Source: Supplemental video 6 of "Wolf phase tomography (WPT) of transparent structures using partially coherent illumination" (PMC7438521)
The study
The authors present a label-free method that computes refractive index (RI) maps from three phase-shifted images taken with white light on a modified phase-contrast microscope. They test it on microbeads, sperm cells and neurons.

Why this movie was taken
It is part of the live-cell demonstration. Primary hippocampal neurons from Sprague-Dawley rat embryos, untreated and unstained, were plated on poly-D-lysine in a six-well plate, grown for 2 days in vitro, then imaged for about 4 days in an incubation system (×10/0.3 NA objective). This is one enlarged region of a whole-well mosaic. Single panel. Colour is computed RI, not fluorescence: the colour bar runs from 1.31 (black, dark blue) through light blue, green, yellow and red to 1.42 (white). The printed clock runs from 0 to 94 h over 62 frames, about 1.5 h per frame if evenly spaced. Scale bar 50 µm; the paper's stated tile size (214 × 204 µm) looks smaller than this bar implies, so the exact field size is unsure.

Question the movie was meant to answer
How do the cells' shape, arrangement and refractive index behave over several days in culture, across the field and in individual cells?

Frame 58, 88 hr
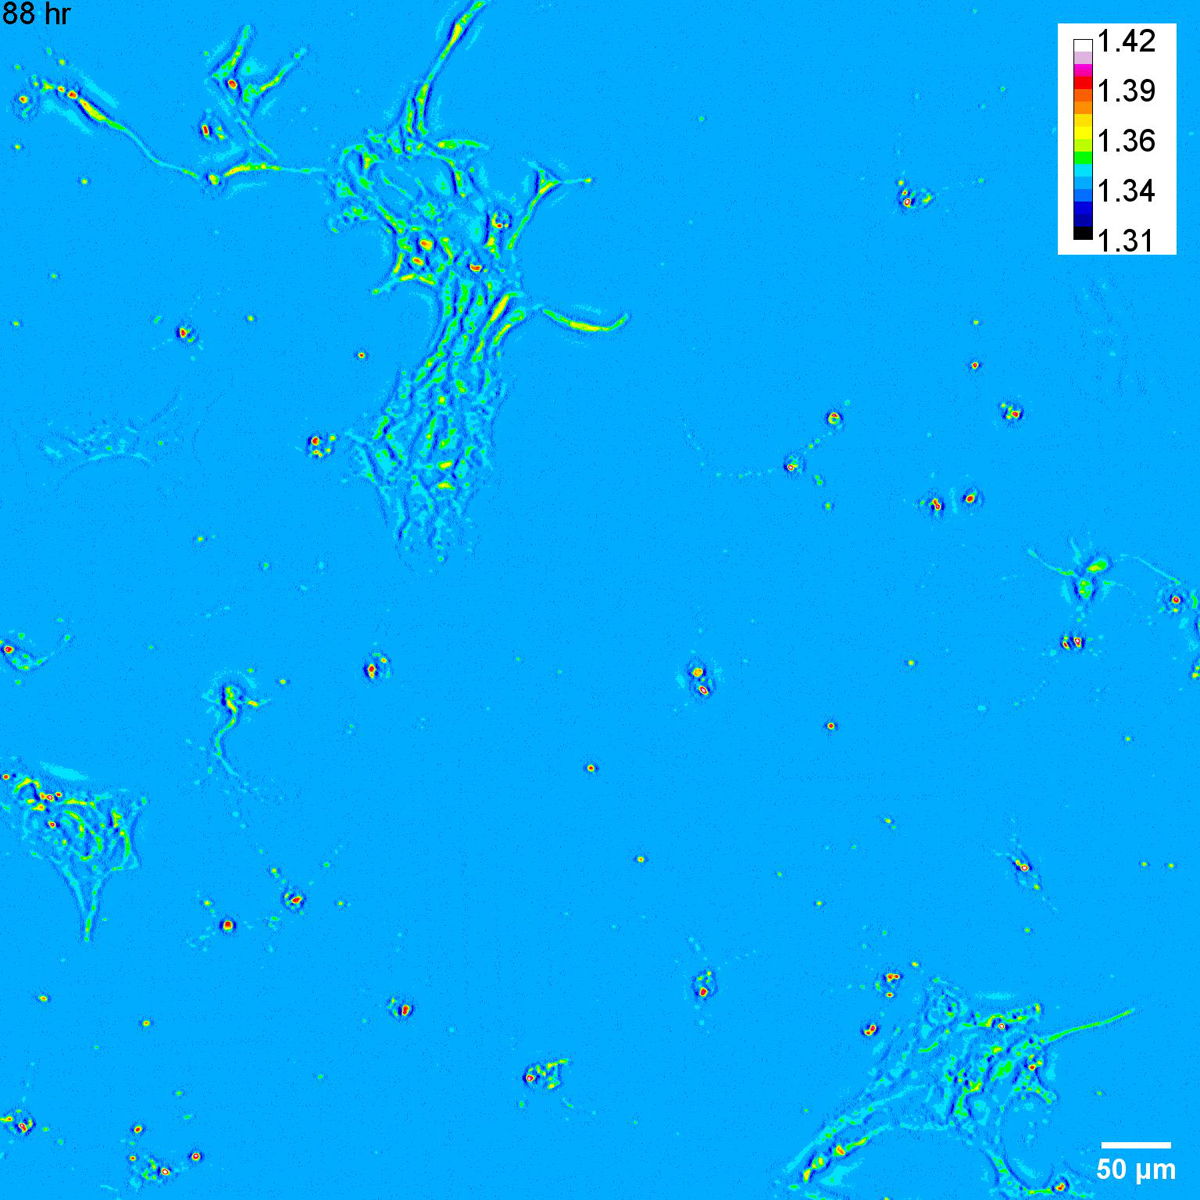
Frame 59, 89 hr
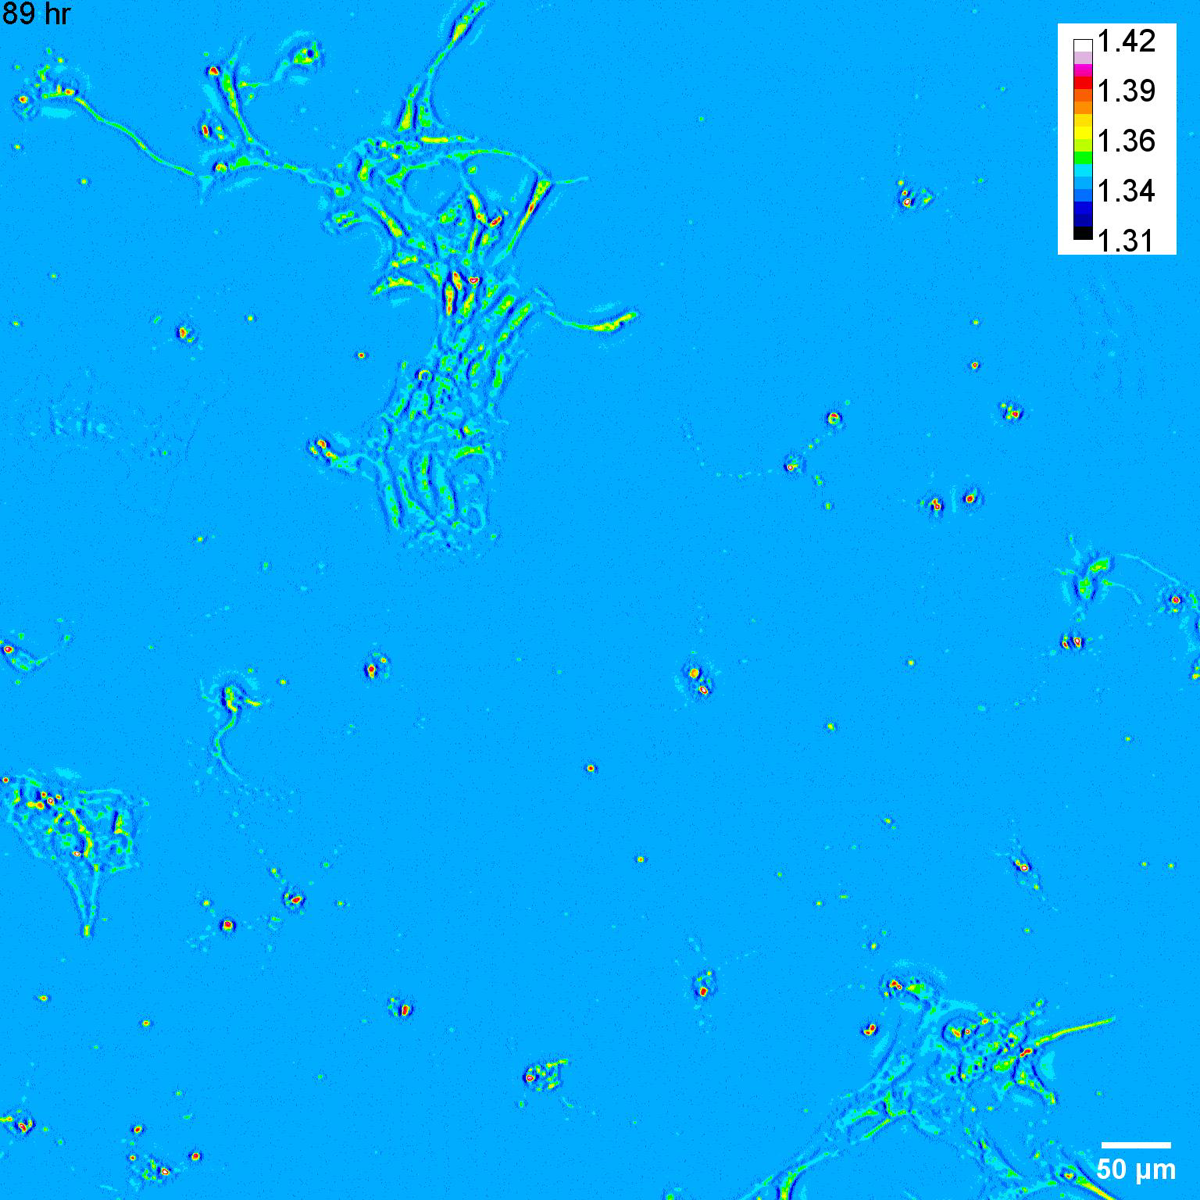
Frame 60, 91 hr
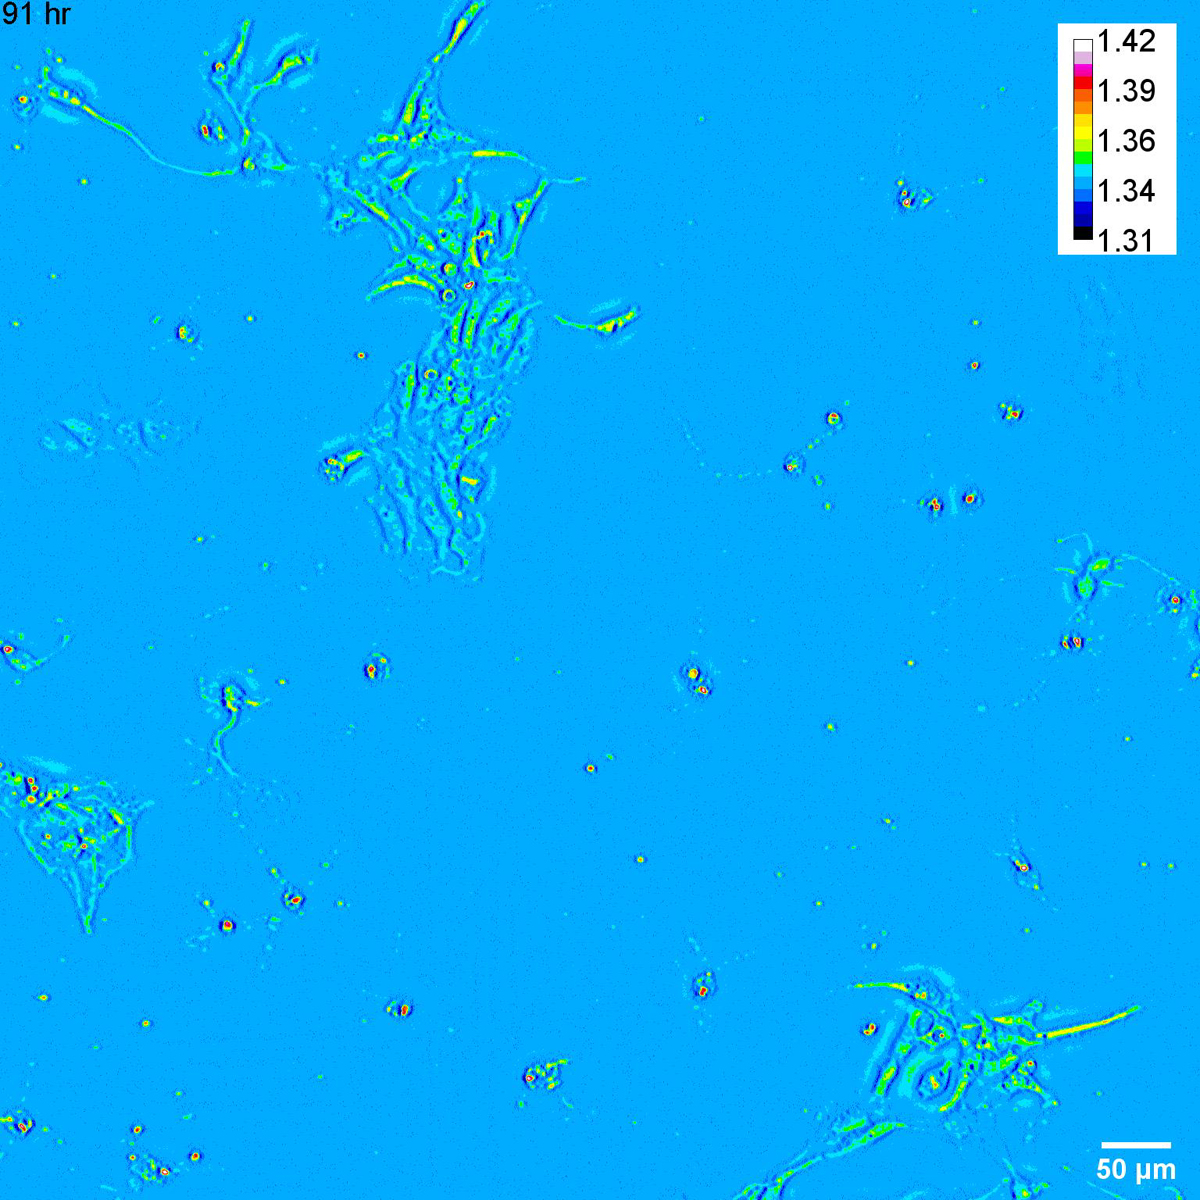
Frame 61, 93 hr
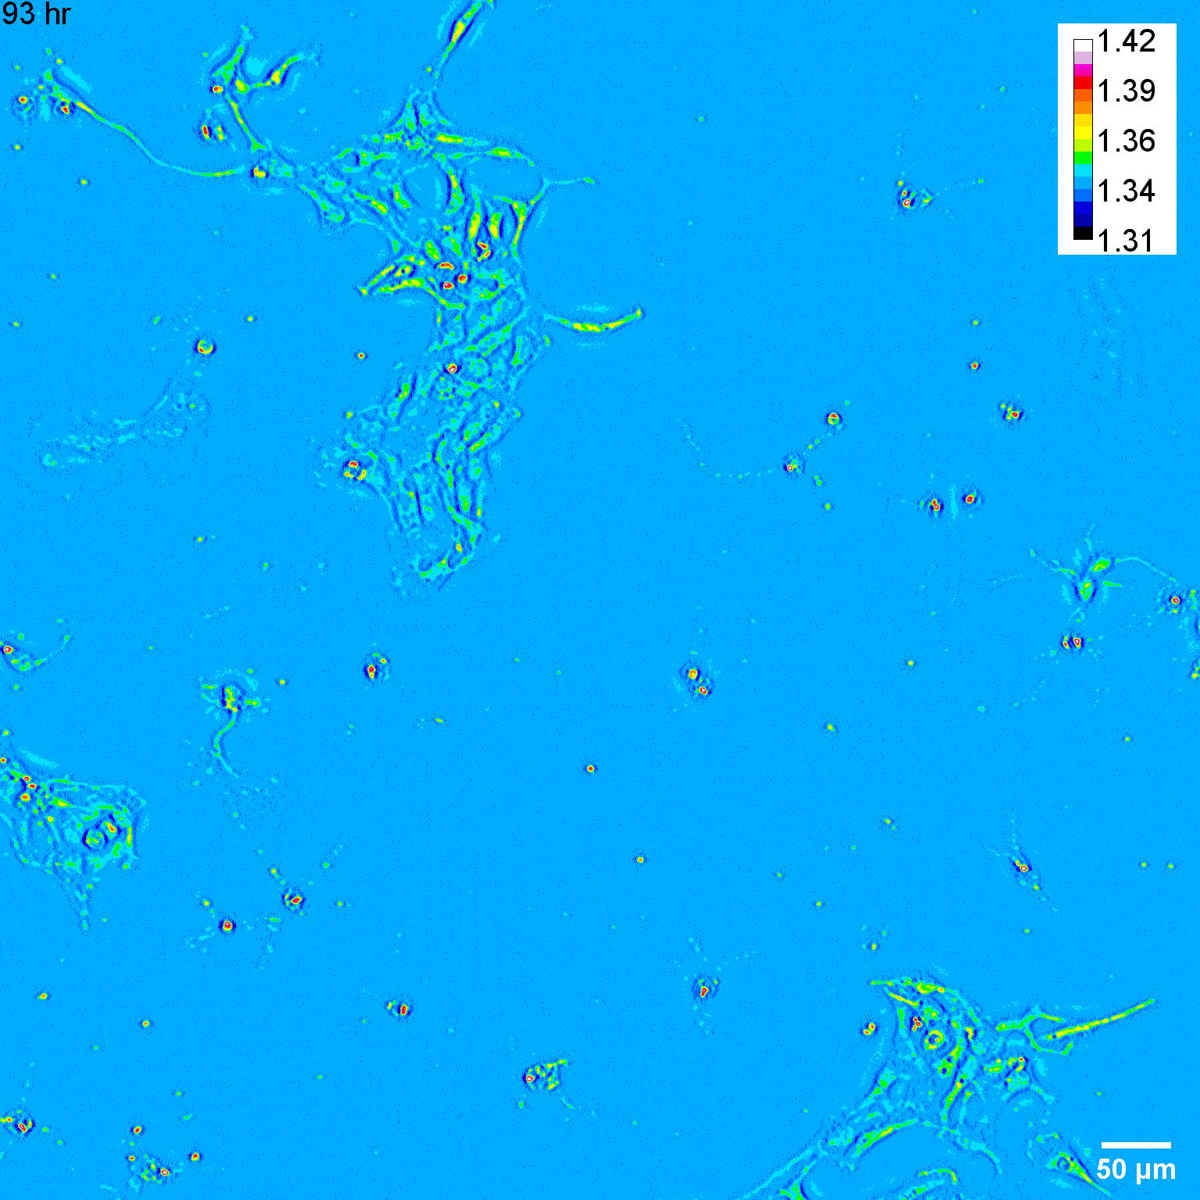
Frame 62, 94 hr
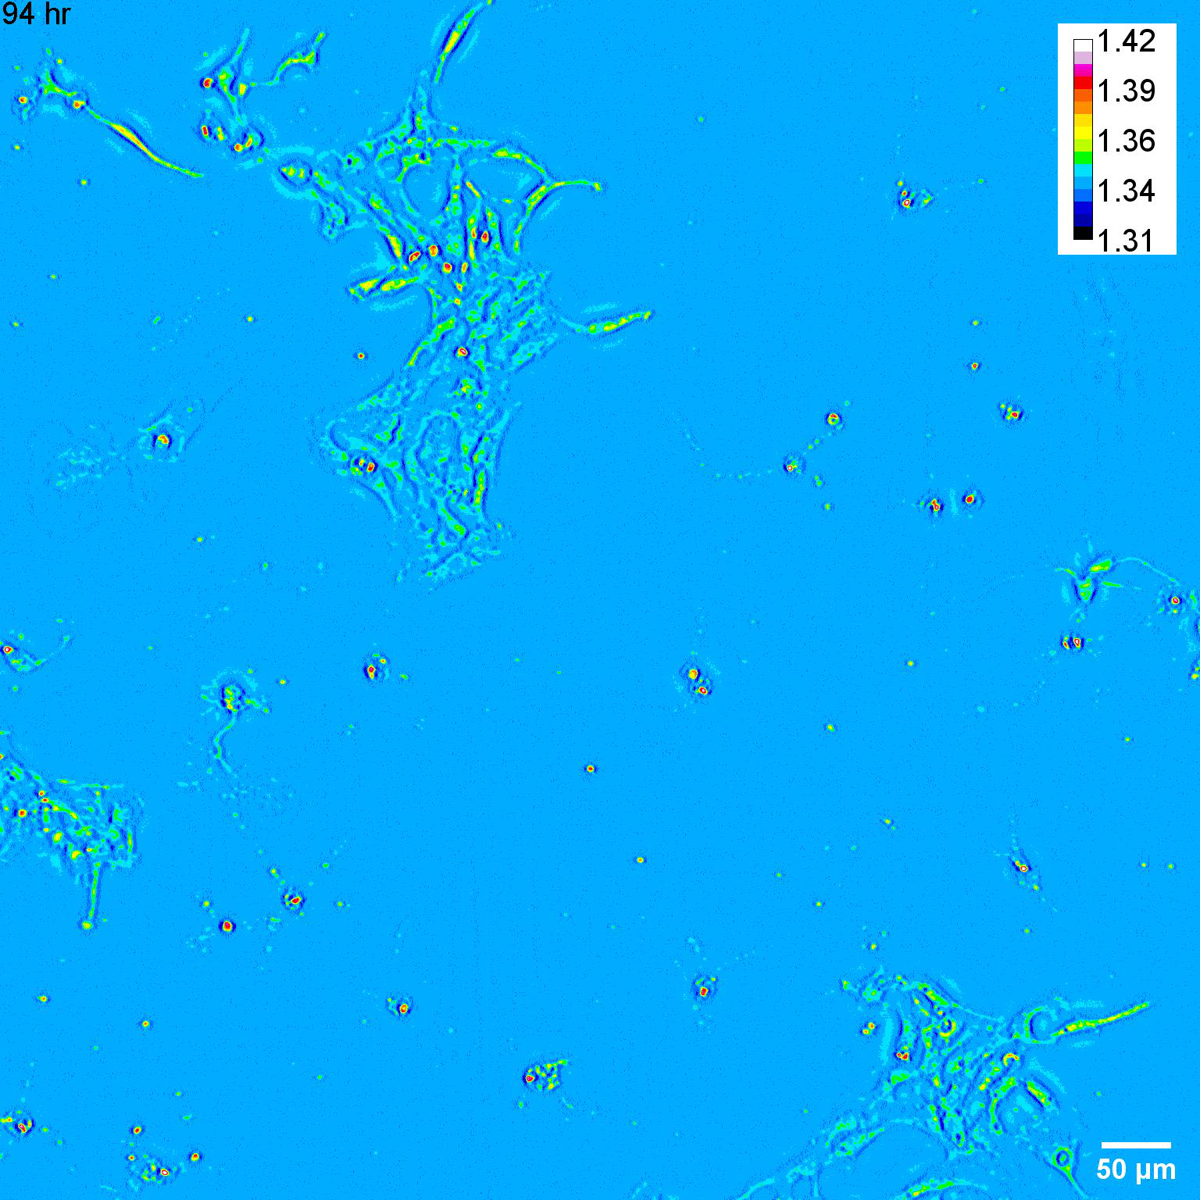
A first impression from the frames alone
A flattened cell retrieves a dead soma, which appears to leave its beaded neurite trail behind. Seen: the remnant had barely moved since its neuron died near 51 h. It shifts slightly as the pale cell stretches toward it at 93 h and looks rounder and smoother than before. One frame later it lies about 70 µm away, inside the pale cell's flat cytoplasm. Faint beads of the old neurites seem to stay on the substrate. Inference: the soma was cut free, gripped and hauled, perhaps by a retracting protrusion too thin to register, and the neurite debris was not collected. At least 70 µm in about 1.5 h is fast for whole-cell crawling, so retraction of an already spread lamella fits better. Phagocytosis by astrocyte-like or microglial cells is known, but uptake is not shown here.

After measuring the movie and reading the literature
Spread cell appears to carry off dead neuron
A dead nerve cell body that had sat still for about 40 hours suddenly moves and ends up about 70 µm away, over or inside a nearby flattened cell, while only some of its debris stays behind.

A neuron at upper left collapses between frames 33 and 34, about 51 h; its soma condenses and its neurites break into spots. The remnant then stays in place for about 40 hours, apart from a drift shared with nearby debris. It moves about 21 µm between frames 60 and 61 and about 72 µm between 61 and 62, ending over or inside a very flat cell. Local registration shifts by 0.3 px or less, and 41 other stable remnants and specks have a median step of 0.56 px and a maximum of 5.65 px. One dense body is present near the target in each frame and the old site ends empty. The movement is real: 1 of 1 event.

Cause is not directly tested. Contact in frame 61 is not resolved, the first step is partly sideways, and uptake cannot be judged. What favours a pull is that the flat cell's presumed nucleolus moves about 4 px while the corpse moves 98 px, and that another corpse, static until frame 58, is met by a visible protrusion in frame 59 and travels about 41 µm into its colony. A third is met in frame 59 and probably carried in, with uncertain identity afterwards. Of 18 larger remnants away from any detected cell, 17 show no displacement; the other is the focal corpse, because the mask does not see the pale cell.

A count also speaks against a simple rule. Of 8 remnants reached by the mask, 2 moved, 1 was lost and 5 stayed. Some may be near misses, since the mask includes halos, but proximity alone does not cause movement. I therefore claim hauling only for these events, at about 80% for the focal one, and give chance floating about 12%.

The claim that the neurite trail is left behind is only half right. Of six reliable spots that appeared after death, three stay and three go, with no clean split by distance. One conspicuous speck was there before death.

The cell is thin, broad and seems to divide near frame 50, which suggests astroglia without proving it.

The source paper discusses RI statistics and other neurons and does not mention this. The act itself is known: astrocyte processes adhere to dead cells and drag them to the cell body (PMC3312890). Only the setting is left as new: spontaneous death, a corpse long in place, and label-free imaging. I rate it real, ordinary and of modest interest.

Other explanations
1. Chance detachment and floating, then landing on the cell: about 12%. For: partly sideways first step, rounding of the body, unresolved contact in 61, and 5 of 8 mask-contacted remnants not moving. Against: 17 of 18 uncontacted remnants show no displacement, and it stops beside a nucleus.
2. A different particle arrived: about 3%. Against: one candidate in each frame and empty old site.
3. Registration or stitching error: under 1%. Against: shift 0.3 px or less, static neighbours.
4. Carried on the cell surface without uptake: about 40%, a sub-case of the main explanation; not separable here.
5. Microglia rather than astroglia: about 15%. Against, by appearance only: large, thin, broadly spread and apparently dividing.

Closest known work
PMC3312890 (opened, passages): nearest. Same: time-lapse shows astrocyte processes adhering to whole dead cells and dragging them to the cell body (Fig. 3A, Video S1), with engulfment confirmed by microscopy. Differs: mouse stem-cell-derived cultures after a scalpel cut, free-floating corpses. Left as new here: only the setting (spontaneous death, corpse in place about 40 h, label-free imaging) and an unproven hint about debris.
PMC10276914 (opened, passages): human astrocytes take up and store UV-killed neurons; same uptake, no matching hauling seen in the passages read.
PMC9674339 and PMC7667883 (abstracts only): microglial branches engulf apoptotic neurons; astrocytes extend processes to engulf microglial debris.

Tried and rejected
All-object blob matching gave many false moves in crowded colonies. My first control set contained the three event corpses, giving a 9.1 px maximum that was an event itself; redone without them. Two scripts failed part-way and were rerun. Summed RI does not test uptake: 1.8-2.8 for the focal body and a dip to 1.59 in frame 60 for the second corpse. A non-background map showed no bridge to the corpse in frame 61. The automatic contact mask misses the pale cell, so it cannot test the focal case, and mask contact did not predict movement. The idea that the trail is left whole was rejected.

